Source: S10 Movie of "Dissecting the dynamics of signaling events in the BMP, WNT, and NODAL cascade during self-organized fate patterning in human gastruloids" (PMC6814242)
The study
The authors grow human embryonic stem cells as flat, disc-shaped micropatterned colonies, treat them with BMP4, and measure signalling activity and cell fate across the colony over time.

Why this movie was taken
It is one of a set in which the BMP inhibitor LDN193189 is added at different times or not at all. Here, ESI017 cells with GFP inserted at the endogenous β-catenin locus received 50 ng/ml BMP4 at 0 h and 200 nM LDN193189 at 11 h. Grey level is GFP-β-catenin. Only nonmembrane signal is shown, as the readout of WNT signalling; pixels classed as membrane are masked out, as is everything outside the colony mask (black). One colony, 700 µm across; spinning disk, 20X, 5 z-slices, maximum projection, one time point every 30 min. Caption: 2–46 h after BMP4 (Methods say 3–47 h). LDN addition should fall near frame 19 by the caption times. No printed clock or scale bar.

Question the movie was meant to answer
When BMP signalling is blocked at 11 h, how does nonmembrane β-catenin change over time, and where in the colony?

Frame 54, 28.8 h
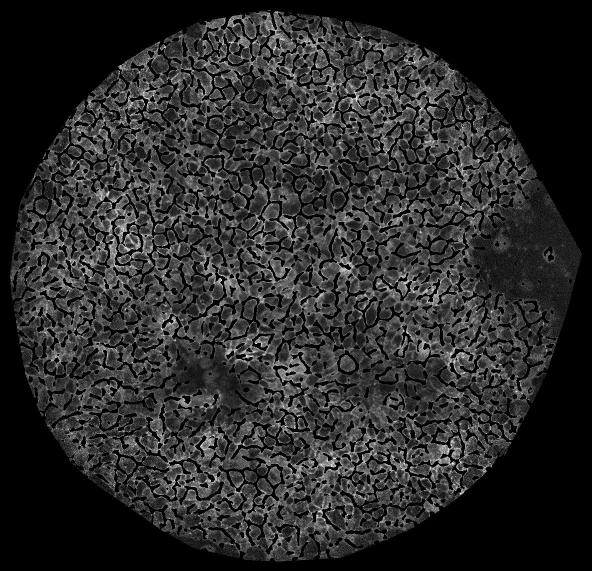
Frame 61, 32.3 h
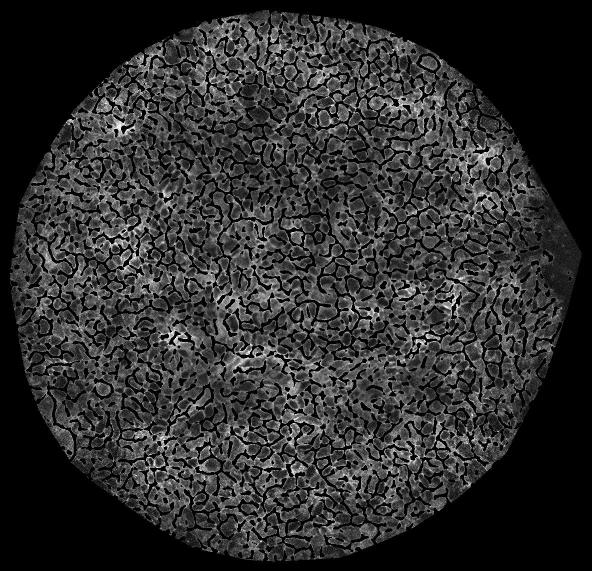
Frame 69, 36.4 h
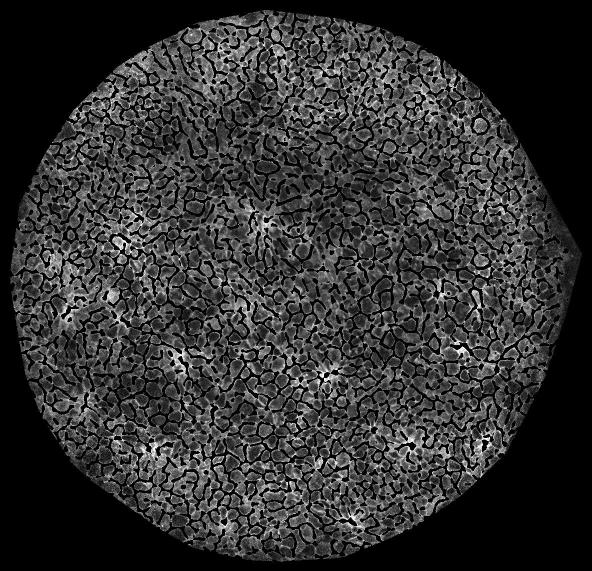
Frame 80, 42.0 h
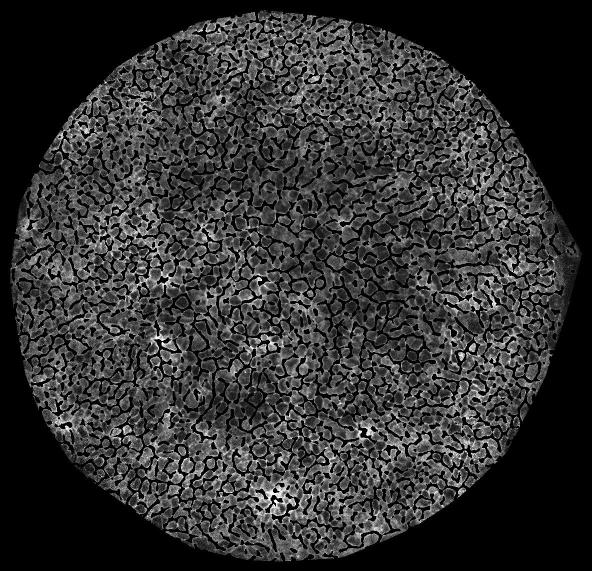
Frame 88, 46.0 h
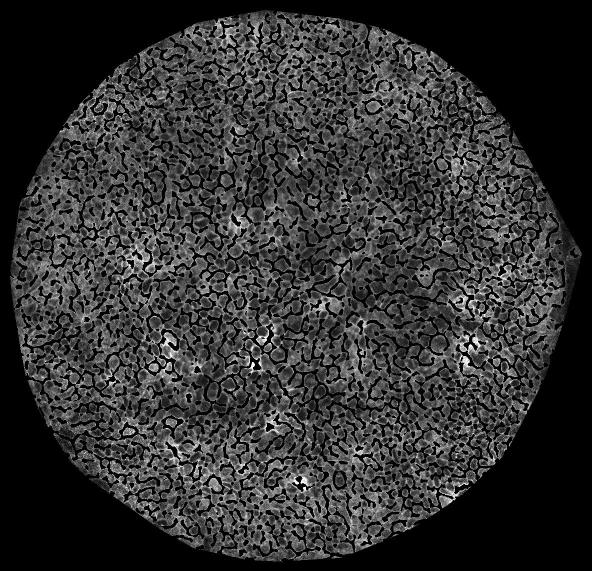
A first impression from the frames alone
Edge cells stay small, bright and tightly outlined when BMP is blocked from 11 h. Seen: from about 36 h to the end, the rim consists of compact polygonal cells with strong nonmembrane GFP-β-catenin. According to the notes, the sibling without LDN has large, dim edge cells. Inference: sustained BMP may actively remove edge cells from the WNT-responsive state as they become extraembryonic or amnion-like. An 11 h pulse would then start WNT without completing edge fate. The belt could sit at the edge because no BMP-dependent exclusion zone forms, rather than because WNT ligand fails to spread.

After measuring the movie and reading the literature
Blocking BMP early keeps edge cells small, bright
When the signal BMP is switched off 11 hours after it was given, the cells at the rim of the one filmed disc of human stem cells are small and hold high levels of the WNT-linked protein β-catenin late in the movie, whereas the rim of the disc filmed without the block is large-celled and dim.

In micropatterned human stem-cell colonies, BMP4 turns the rim into extra-embryonic-like cells while WNT activity forms a ring further in. The first reader noticed that with BMP blocked at 11 h the rim is instead small-celled and bright, and proposed that sustained BMP excludes edge cells from the WNT-responsive state.

What could not be tested comes first: no staining, washout, tracking or combined inhibitor data exist in these files, so cause is inferred.

The brightness is seen. Over the last ten frames the 25-75 µm band is 1.11 times the 110-200 µm band with LDN at 11 h (10 of 12 sectors), against 0.68 in the untreated sibling (0 of 12), and this survives away from the membrane mask. Closed-outline edge cells are about 0.7 times interior size here and over twice in the sibling (crops). A watershed sizing disagreed (1.1-2.4 here) and was rejected because it merges poorly outlined cells. The last 25 µm is dimmer than the 50-100 µm peak, and outlines are not tighter at the rim.

Three of three movies with LDN have bright edges, three of three without have dim, large-celled ones, one colony each. With LDN at 23 h, edge cells are not enlarged but not clearly smaller than interior. The paper's averages agree on brightness.

Interpretation is partly supported. CDX2 is lost with LDN at 10 h and Brachyury then reaches the margin. Boundary loss of ligand fits poorly with a bright rim under LDN. But 'actively remove' is too strong: the edge clearly falls in only one of three movies without LDN. Blocking BMP from the start leaves the same relative excess at a lower level, so the belt is not specific to an 11 h pulse. And BMP alone may not suffice: with SB the edge is bright although CDX2 is raised, and NODAL-null colonies have more pSMAD1. Whether dimming also needs NODAL is untested. Cell flattening may add to dimness; in the sibling, brightness correlates with masked fraction (0.5).

The source paper already holds the result and the idea: Fig 5A-D and S6B plot edge β-catenin above control after LDN, S7D pairs it with Brachyury, and the text says WNT is likely repressed by BMP in edge cells. PMC10874454 later ties BMP duration to amnion-like fate. What is left is a rough cell-size number, so I score it low.

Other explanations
1) WNT ligand lost by diffusion at the boundary (the Discussion's account of low edge signal). Against: the same boundary gives a bright edge in 3 of 3 LDN movies and with SB. For: the last 25 µm is a little dimmer in all LDN movies. Main cause 0.1.

2) WNT fails to spread inward without BMP (the paper's reading of Fig 5). For: front and peak stay near the edge. It does not explain an edge brighter than the untreated edge (89 against 67). 0.6 that it acts together with the best explanation.

3) Membrane halo or thin flat cells. Against: effect holds at least 4 px from the mask; masked fraction hardly differs. For: local intensity against masked fraction correlates at 0.5 in S12, 0.46 in S15, 0.24-0.29 in S9 and S11, but -0.03 in main. Height is not measurable. Main cause 0.15.

4) Default crowding at the edge unrelated to a WNT response. For: LDN at 0 h has a small bright edge with high SOX2 and no BRA. Contributor 0.4.

5) Dimming needs NODAL as well as BMP. For: SB at 0 h. Untested: SB off-target effects, size of SB edge cells, β-catenin in NODAL-null colonies. 0.4.

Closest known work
- PMC6814242 (opened, the source; nearest): same colonies, same radial result, same proposed repression. Left as new: only a rough number for edge-cell size, from one colony per condition.
- PMC10874454 (opened, passages): BMP duration/time integral sets amnion-like against pluripotent fate; sustained BMP gives amnion-like, transient BMP plus Nodal gives streak-like. No β-catenin or cell size in the passages read.
- PMC7728446 (opened, passages): outer ring of BMP4 micropatterns is TE/amnion-like. Identity, not BMP withdrawal, in the passages read.
- PMC8789905 (abstract only): Nodal short range and relay; related to the NODAL rival.
- PMC3567433 (abstract only): BMP-induced BRA/CDX2 fates.
Searches in checks returned nothing closer.

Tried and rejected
- Watershed sizing: merges cells where outlines are broken. Main ratio 1.11, 2.20 or 2.40 by setting, against the claim; S12 1.31-1.40. Rejected for that instability.
- Closed-outline sizing at 0 px (1 edge and 1 interior outline in main) and 3 px (slivers, ratio 1.00 in all six movies including visible positives): rejected. At 1-2 px it detects the visible large cells of S12 and S15. It samples only closed cells, so it may be biased.
- First run of that script stopped on an empty set; rerun in a check.
- Bare areas during early contraction lower edge means before about 32 h, so those values are not read as signalling; S9's edge was bare past frame 50.
- Whether single edge cells fall, fail to rise or stay small cannot be settled: no tracking.

